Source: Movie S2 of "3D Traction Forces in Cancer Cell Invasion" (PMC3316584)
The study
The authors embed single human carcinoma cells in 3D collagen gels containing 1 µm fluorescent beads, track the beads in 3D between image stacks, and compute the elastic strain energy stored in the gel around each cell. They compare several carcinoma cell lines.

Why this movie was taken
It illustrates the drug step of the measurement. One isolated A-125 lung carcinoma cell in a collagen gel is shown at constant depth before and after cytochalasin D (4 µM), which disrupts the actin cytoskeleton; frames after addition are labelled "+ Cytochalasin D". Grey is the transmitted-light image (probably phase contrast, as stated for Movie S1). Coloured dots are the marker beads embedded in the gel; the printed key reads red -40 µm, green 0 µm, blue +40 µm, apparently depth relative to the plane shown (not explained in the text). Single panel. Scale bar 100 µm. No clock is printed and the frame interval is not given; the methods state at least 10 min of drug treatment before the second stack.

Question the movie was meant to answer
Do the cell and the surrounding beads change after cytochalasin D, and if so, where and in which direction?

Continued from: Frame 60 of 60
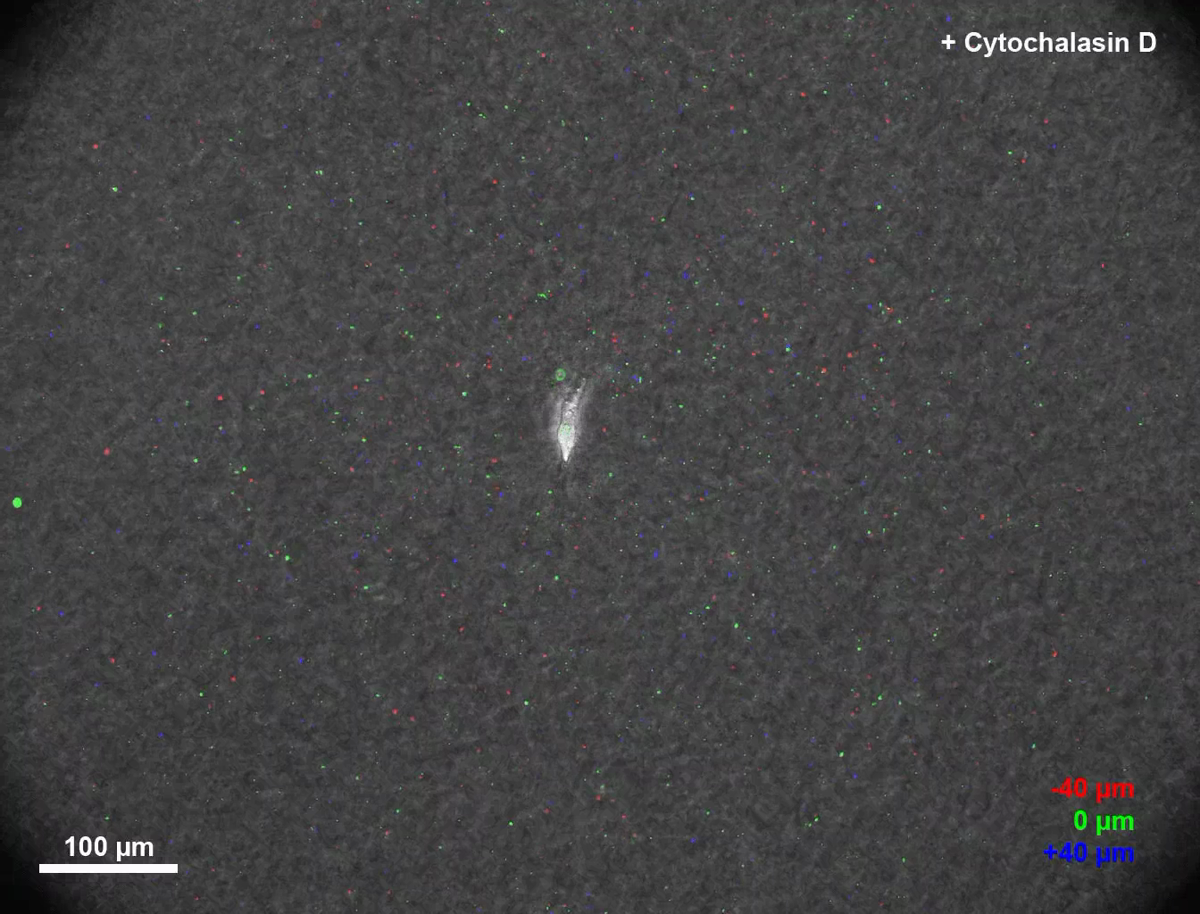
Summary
A carcinoma cell in collagen is mechanically coupled to its matrix: integrins grip the fibres, and actin and myosin II pull on them. The gel stores that pull as elastic strain until the pull is lost. In the untreated state (frames 1 to 30), the A-125 cell was a spindle with a compact bright end and a forked end, and no bead moved. At frame 31, in a single step, the drug label appeared and the matrix had relaxed. Beads just beyond the forked end had moved outward by up to about 6 µm, and those beyond the bright end by about 4 µm the opposite way. Along the cell's axis the recoil faded slowly, to about 1.5 µm at 160 to 200 µm and about 1 µm near 300 µm, outward at both ends. Beads level with the flanks moved less than 1 µm, and drift common to all beads was about 0.6 µm. The bright end tapered and drew back about 6 µm, while the spindle form survived. Frames 31 to 60 show nothing further. The movie holds two images, so it compares states without giving real times or a recoil rate.

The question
Yes, both change, and the movie answers this clearly for direction and place within the imaged planes. Comparing frames 30 and 31 shows beads off both ends moving away from the cell along its long axis, with little motion level with its flanks. The cell's bright end narrows and retracts, while its forked end shifts outward by about 5 µm with the matrix. The gel stays in the same focus, and the same cell's untreated depth series (Movie S1) shows no pointed end, so the shape change is real. This fits release of a lengthwise inward pull. The movie answers only partly on depth: layers 40 µm to either side recoil by up to 2 to 3 µm, but movement along the optical axis is not shown. It does not prove cause, with one cell and no untreated control over the interval, or show whether relaxation was complete.

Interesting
1. Recoil was long-ranged and directional. It halved only slowly with distance off the ends and was almost absent to the sides, at all three depths. Collagen fibres tensed or aligned along the cell's axis may carry the pull, although the cell's lengthwise force pattern alone would also favour this direction. Sure of the pattern, unsure of the cause; test by imaging fibres by reflection and repeating in a non-fibrous gel. Around the fork, the largest shift was beside the shorter prong, while farther out beads ahead of the longer prong moved somewhat more (2.4 to 4.2 against 1.8 to 2.5 µm), so neither prong can be named as carrying most load.

2. The marker-channel signal inside the bright body moved about 11 µm toward the forked end, more than any nearby matrix. The cell body, perhaps with its nucleus, may have been held toward the bright end by actin tension, although the change in cell shape could contribute. The signal might be engulfed beads or autofluorescence. Sure of the shift, unsure of the cause; test with nuclear and membrane labels during treatment.

3. The spindle outlasted the tension loss. Microtubules, remaining adhesions or a collagen channel could hold it; in other carcinoma cells in collagen, protrusions retracted in colchicine but not in cytochalasin B (PMC3534040). Sure of the shape, unsure of the support; test by adding nocodazole, imaging collagen by reflection, and following the cell longer.

